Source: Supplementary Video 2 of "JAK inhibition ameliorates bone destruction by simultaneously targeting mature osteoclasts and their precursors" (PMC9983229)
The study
The authors use intravital multiphoton microscopy of the skull bone (calvaria) of living mice to examine how ABT-317, a selective JAK1 inhibitor, affects mature osteoclasts and their precursors in bone inflammation induced by lipopolysaccharide (LPS).

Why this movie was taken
It follows the precursors. The mice are CX3CR1-EGFP knock-in reporters; green marks EGFP+ monocytoid cells, which the authors treat as osteoclast precursors. Bone is not shown in a separate colour. Three panels, left to right: steady state; LPS plus vehicle; LPS plus JAK inhibitor. LPS was injected into the calvarial periosteum; inhibitor or vehicle was given for 5 days (inhibitor by mouth, twice daily), and imaging was done five days after LPS. Each panel shows one visual field over time. Stacks were taken every 30 s; the printed clock runs from 0:00:00 to 0:10:00 (10 min). Scale bar 30 µm.

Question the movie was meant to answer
How do the EGFP+ cells move and behave in each of the three conditions, and do the conditions differ?

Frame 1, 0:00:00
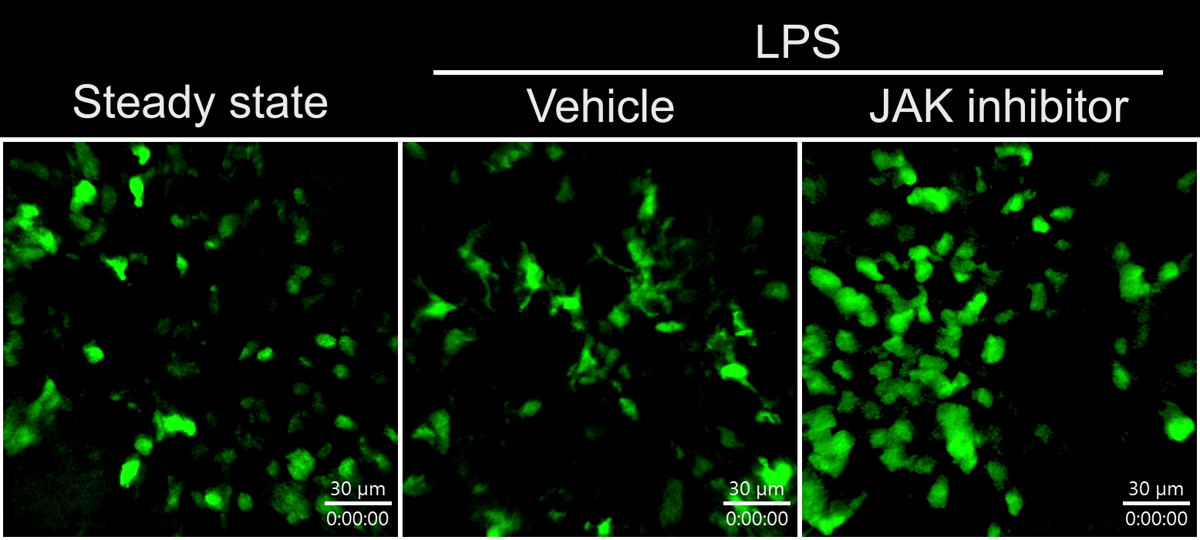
The skull marrow houses monocyte-lineage cells that switch on CX3CR1, so EGFP here marks monocytes and macrophages, a pool from which osteoclasts can arise. From other work, M-CSF and RANKL drive some of these cells to the bone surface, where they fuse into bone-resorbing osteoclasts, while chemokines and lipid signals govern their traffic between blood, marrow and bone. LPS triggers TLR4, and the resulting cytokines boost both recruitment and differentiation. JAK1 does not relay TLR4 itself but acts downstream, at receptors for IL-6-family cytokines and interferons, so the inhibitor tests whether that secondary cytokine loop changes precursor behaviour.

At steady state, the cells are scattered, mostly compact, and only a few are elongated or angular. Five days after LPS with vehicle, many cells are instead stretched and branched, extending thin processes into the surrounding tissue, which suggests activated macrophage-like cells that are probing or crawling. With inhibitor, the cells are plump and crowded on one side of the field, with few long processes. JAK1 blockade therefore has not emptied this site of EGFP+ cells, but it may have limited their polarization. Shape alone cannot establish motility, and crowding in a single field may reflect local marrow anatomy.

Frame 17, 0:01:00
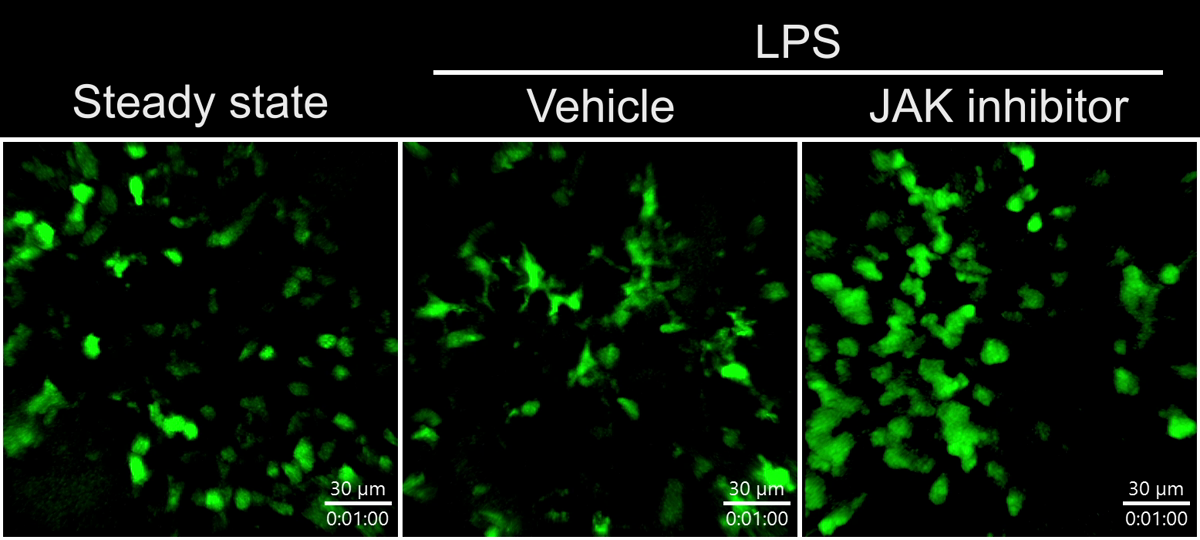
The EGFP+ cells are remodelling their edges faster than they relocate, probably by building actin-driven protrusions in some places and pulling them back with myosin in others. In the vehicle-treated LPS field, most branched cell bodies hold their places while their arms change. Some thin processes between neighbours shorten or fade as other arms broaden, which looks more like local probing than sustained travel. At steady state, many compact cells stay put, though a few change outline or shift slightly.

The inhibitor-treated cells are also active: within the crowd, one stretches at 30 s, then becomes compact and lobed by 1 min, while others reshape their blunt ends. This weakens my suggestion that JAK1 blockade limits polarization, although long, thin processes remain uncommon here. Such rapid changes need no new gene expression, so five days of altered cytokine signalling would more likely set the cells' motile style. Neighbours that now seem joined may only overlap in depth, so this is not evidence of fusion.

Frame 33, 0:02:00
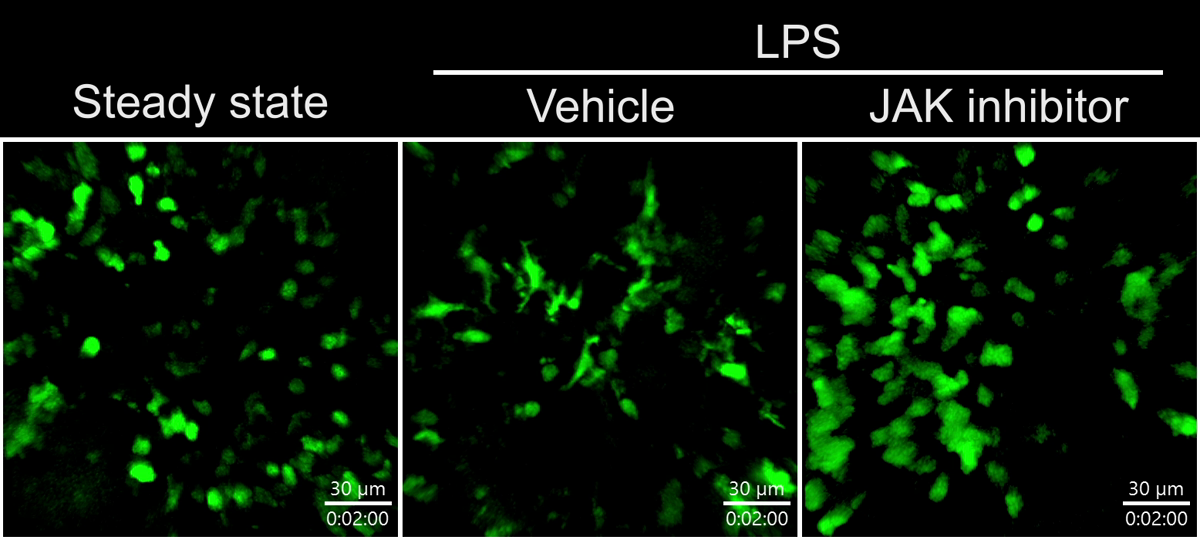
The EGFP+ cells keep making and breaking contacts with their neighbours, and a few in every field now also move their bodies. With inhibitor, the group at the upper edge of the crowd resolves into separate cells by 1:30. Lower down, a V-shaped pair still touches at its base at 1:30 but has parted by 2:00, one member now abutting a different neighbour. For these cells brief contact or overlap in depth fits better than fusion. At the crowd's open side, a dim cell comes roughly 6 µm closer to its neighbours. Reshaping and crawling therefore persist under JAK1 blockade, probably through cortical actomyosin turnover that does not need continuous JAK1 signalling.

In the vehicle-treated LPS field, one cell draws out from a broad triangle into a slanting spindle, yet the branched cells nearby remain anchored, probably by matrix or stromal adhesions. A broad, dim compact cell next to them narrows, brightens and shifts about 5 µm, so not every inflamed cell is anchored. At steady state, one elongated cell travels roughly 6 µm and becomes two-lobed, and a joined chain loosens, so resting marrow is not static either. One minute is too short to rank the conditions by speed.

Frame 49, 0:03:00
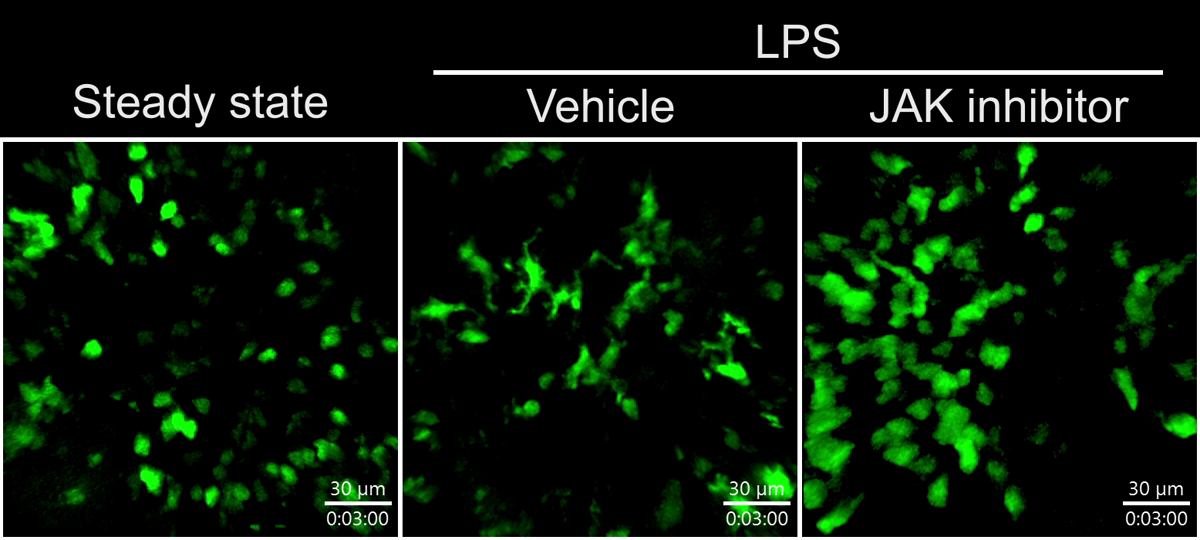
Some inhibitor-treated cells now switch from blunt, compact shapes to stretched ones, so JAK1 blockade has not removed their ability to polarize. In the upper crowd, a small forked cell lengthens by 2:30 and by 3:00 has drawn out a slender strand that meets or overlies the group below. Nearby, a triangular cell elongates while a smaller, dimmer neighbour first bends into an arch and then extends toward it, and by 3:00 the two look like one chain nearly 40 µm long. The dimmer cell had already come about 12 µm closer between 0:00 and 2:30, so it is crawling rather than only probing. Probably actin-driven leading edges are squeezing through gaps between marrow cells. My contrast based on few long processes under inhibitor was therefore too strong.

In the vehicle field, the central branched cells lengthen thin, hooked arms while their bodies barely move, consistent with anchored probing. The slanting spindle shortens into a compact, pronged shape, and the rounder cell beside it stretches toward the adjacent column. At steady state, the cell that had travelled about 11 µm by 2:00 comes to rest, compact. Crawling is thus present at rest and with inhibitor, while vehicle stands out for its anchored, branched cells.

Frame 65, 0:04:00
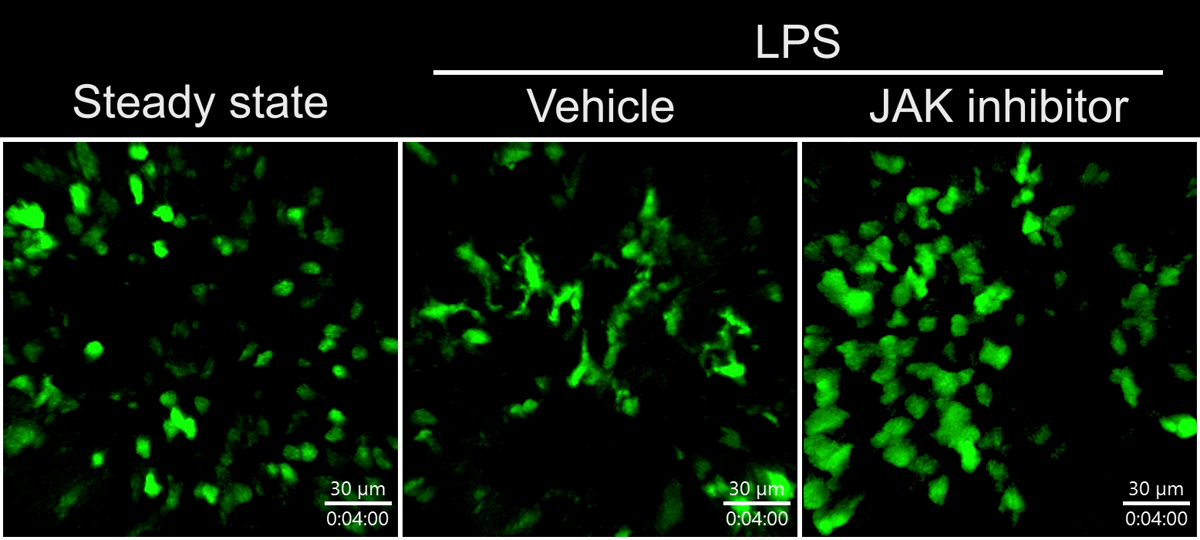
The inhibitor-treated cells reverse much of the stretching they had just shown, so their polarization here is brief. The slender strand in the upper crowd shortens by 3:30, and by 4:00 its cell is compact. The chain breaks at its lower end, leaving a rounded cell there, while the bright, formerly triangular cell moves several micrometres along it and becomes lobed. The dim cell that had extended to meet it no longer has an outline of its own; it probably lies over or under the bright cell, but this view cannot exclude closer union. A different, arched cell in the upper crowd straightens by 3:30, then broadens and keeps a short trailing point. Where cells recoil, protrusions probably lost adhesion or were overtaken by cortical myosin contraction, whereas the bright cell's body does follow its leading edge.

The central vehicle-treated cell instead holds its base and sends a thin process toward the branched cells above, now roughly 15 µm long, while a neighbour's arched arm disappears. This fits anchored sampling of the surroundings. At steady state, most cells keep their places, though a small compact cell becomes distinct by 3:30, perhaps moving in from another depth. The styles differ mainly in whether cells move and reshape their whole bodies or only their arms.

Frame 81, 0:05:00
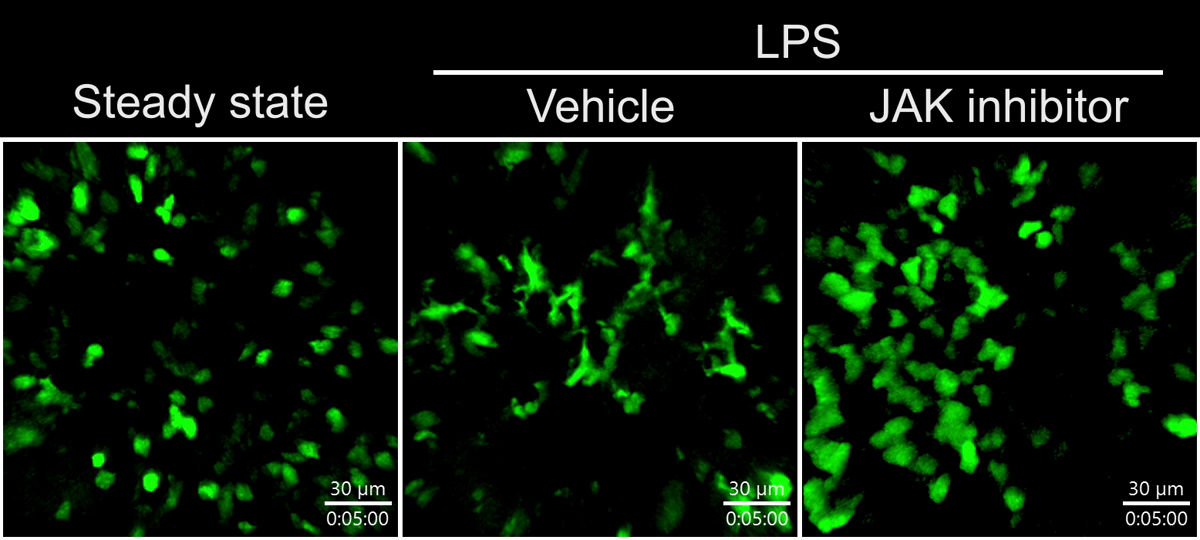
The inhibitor-treated cells change neighbours by sliding past one another, which takes no more than a few micrometres of movement. In the upper crowd, two overlapping cells separate by 4:30 and lie side by side at 5:00 with a thin gap between them, so each has kept its own boundary. The rounded cell below flattens, then slants beneath them. Outside the crowd, a dim body beside a bright cell brightens and stands clear as a second round cell by 5:00, probably rising from another depth. The bright cell that had advanced along the chain draws out its ends into a crescent, and with its neighbours forms an arc around an unlabelled space roughly 15–20 µm wide. That space may be a vessel or EGFP-negative marrow cells; nothing here identifies it.

The central vehicle-treated cell keeps its base and upward process for another minute while its foot broadens until it touches or overlaps the adjacent column by 4:30, so its arms can outlast the brief stretches seen under inhibitor, probably through firmer adhesion. At steady state, one compact cell becomes angular, and the cell that had travelled and stopped begins to move back the way it came.

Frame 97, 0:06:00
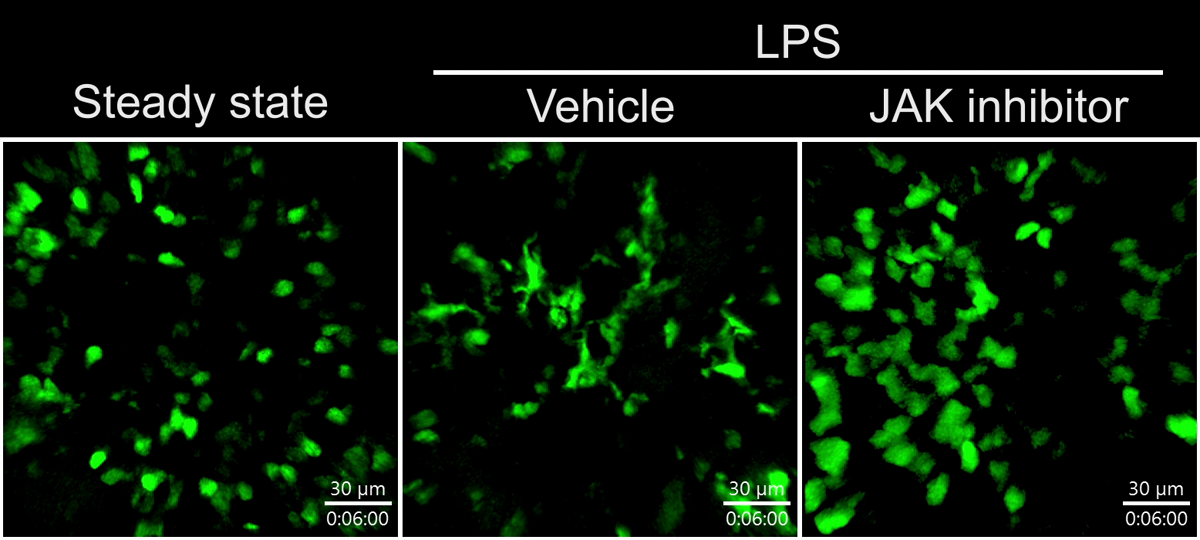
The inhibitor-treated cells pair shape change with short relocation. A small elongated cell steps from the pair at the upper edge toward the arc, covering roughly 8 µm in two successive 30 s steps, until it abuts or overlies it by 6:00. One minute cannot show persistence. Its slender form suggests amoeboid crawling, with a protruding front and a contracting rear. The side-by-side pair separates: one member becomes lobed by 5:30 and then stretches sideways into pointed ends, while the other compacts. The cell slanting beneath them shifts away. The arc persists although its members change, which fits a lasting structure inside it, perhaps a vessel.

In the vehicle field, the central cell keeps its foot and upward process while a branched neighbour extends new fine arms. A rounder cell beside the column retracts its stalk and moves about 5 µm away from where the stalk had pointed, so a compact cell can relocate here too while branched cells stay. At steady state, two compact cells elongate and shift slightly, one of them the returning cell, while most stay put.

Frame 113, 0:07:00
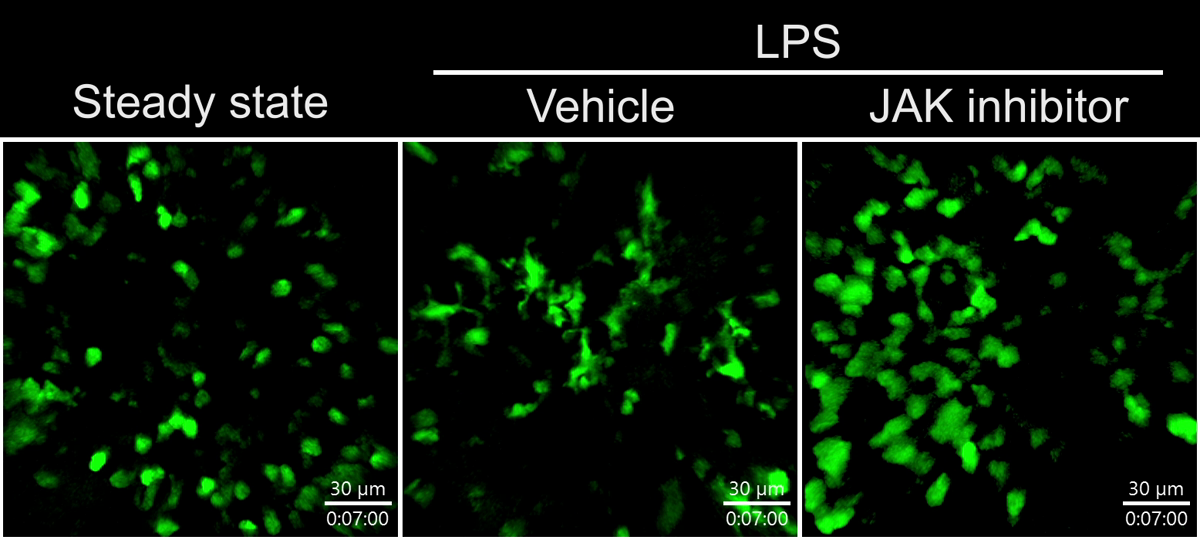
The inhibitor-treated cells extend the arc into a nearly closed ring around the mostly unlabelled space. On its open side, a rounded cell becomes three-pointed by 6:30, then draws out a slender stalk that meets or overlies the cell below by 7:00. A dim EGFP+ cell stays inside the ring throughout, which weakens my vessel idea: a freely circulating cell would wash away, though an adherent cell or one at another depth could remain. The stretched cell beside the ring loses its sideways points and becomes a club. Nearby, two separate cells come together as a chevron, probably another contact rather than fusion.

At steady state, the returning cell covers roughly 8 µm in two successive steps and rounds up close to where it began at 0:00, so short relocation is not peculiar to inhibitor treatment and this cell has gone out and back along nearly the same path. In the vehicle field, the central cell and the adjacent column part by 6:30. The column's lower end withdraws more than the cell's foot does, while the cell body stays, showing that even its longer-lived contacts can detach.

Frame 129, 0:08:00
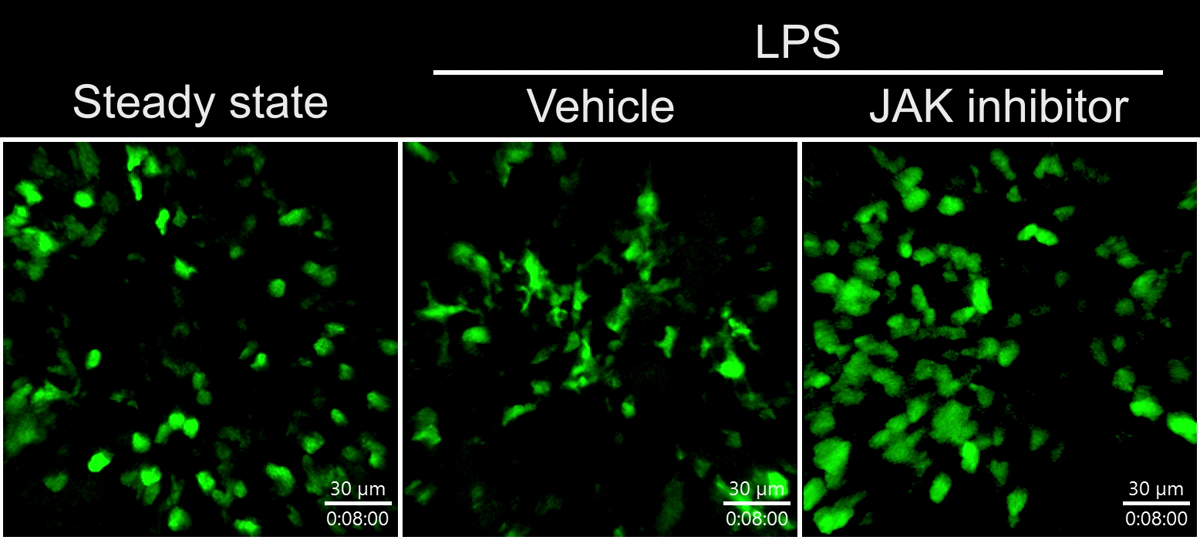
An inhibitor-treated cell now completes a crawling step, its body following its own protrusion. The three-pointed cell beside the ring thickens into a rod by 7:30, so its stalk was probably a leading edge, not a tether. By 8:00 the cell body lies roughly 9 µm farther along that path, against the lower cell, and has left a gap in the ring behind it. Contraction at the rear probably pushed the body forward, so JAK1 blockade leaves this machinery working. The bright cell opposite straightens along the ring's edge without leaving, while the dim inner cell stays put; the empty space thus keeps its outline as individual neighbours move.

In the vehicle field, the central branched cluster thins into separate strands and the tapered cell above it gathers into a rounder body with a fine tip, both largely in place. At steady state, a clump resolves into distinct round cells, and an angular cell elongates with little displacement.

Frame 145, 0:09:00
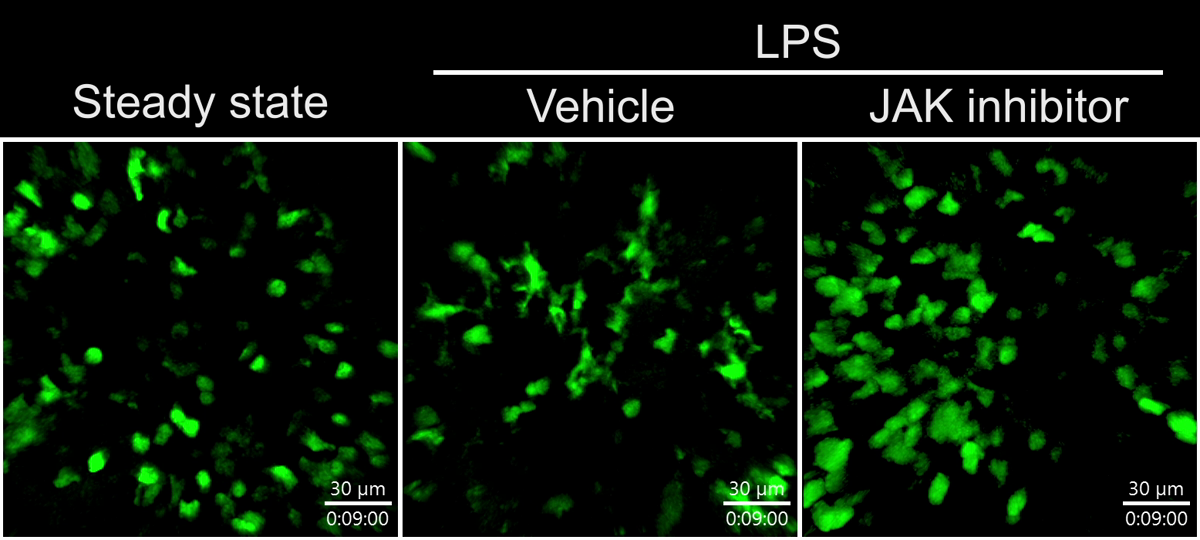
The inhibitor-treated cell that crawled along the ring does not carry on alone. By 8:30 it has shortened and overlaps the cell ahead of it, and by 9:00 these two and a crescent-shaped neighbour make one three-armed outline with no clear boundaries. Its earlier step now looks like one bout of movement, perhaps halted by contact or by a leading edge that lost polarity. The outline could be tight contact, overlap in depth or the start of a union; one minute cannot tell. The dim inner cell is still faintly separate at 8:30 but cannot be told apart by 9:00, when the ring cell beside it has broadened inward; it may have joined or slid under that cell, or changed depth. A small stalked cell outside the ring moves roughly 5 µm away from it and rounds up.

In the vehicle field, the branched cells rework their arms around largely fixed bodies, and the uppermost cell loses its fine tip. At steady state, two round cells draw together into one bilobed outline while a neighbour further up curls into a crescent, so contacts there also form and break.

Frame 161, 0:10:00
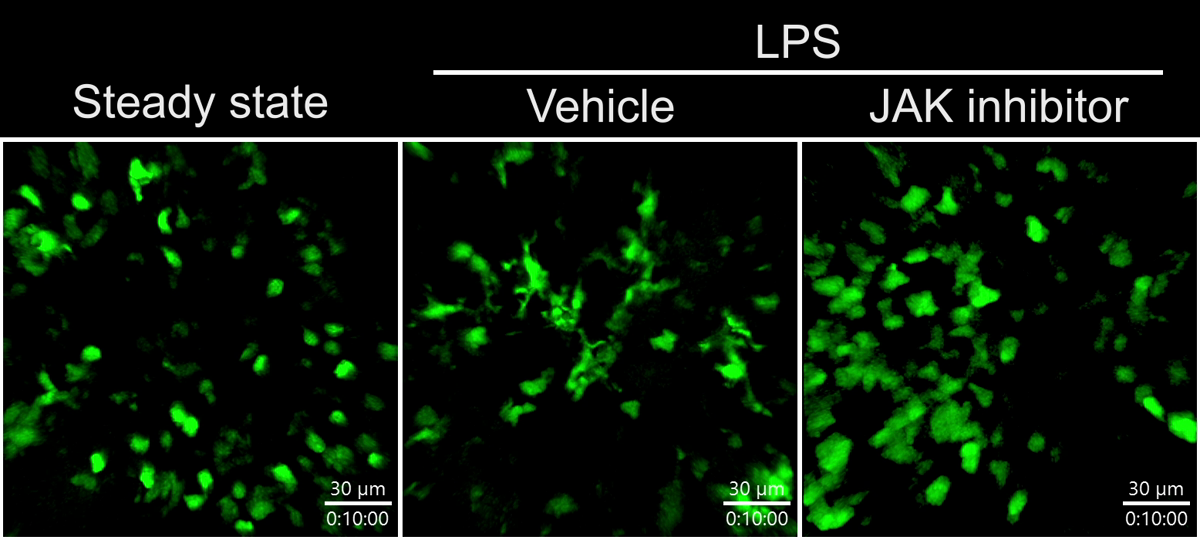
The inhibitor-treated cells go on reshaping to the end, so five days of JAK1 blockade has not frozen their cytoskeleton. The three-armed group that includes the crawling cell draws in its arms by 9:30 and is a single four-cornered body by 10:00. That body covers about 120 µm², slightly more than the crawling cell and the cell ahead of it covered together at 8:30, and neither is seen to emerge, so it is probably at least two cells stacked or tightly pressed. Fusion is possible but not shown. Beside it, a cell leaves the adjoining clump and becomes triangular. Outside the ring, the chevron pair slides together into one oval that still shows two bright cores, which favours overlap.

In the vehicle field, the central cells rework fine, lattice-like arms while their bodies largely hold, although the compact cell beside the column now lies about 9 µm from its 5:00 position. At steady state, an elongated cell contracts, and the cell that had gone out and back sets off again along its path by roughly 7 µm.

Over ten minutes, the clearest contrast is style: anchored branching with vehicle, whole-body reshaping and short crawling with inhibitor, and compact cells at rest, some of which crawl as far. These single fields show no obvious block of precursor motility; ranking speeds needs tracking across mice.

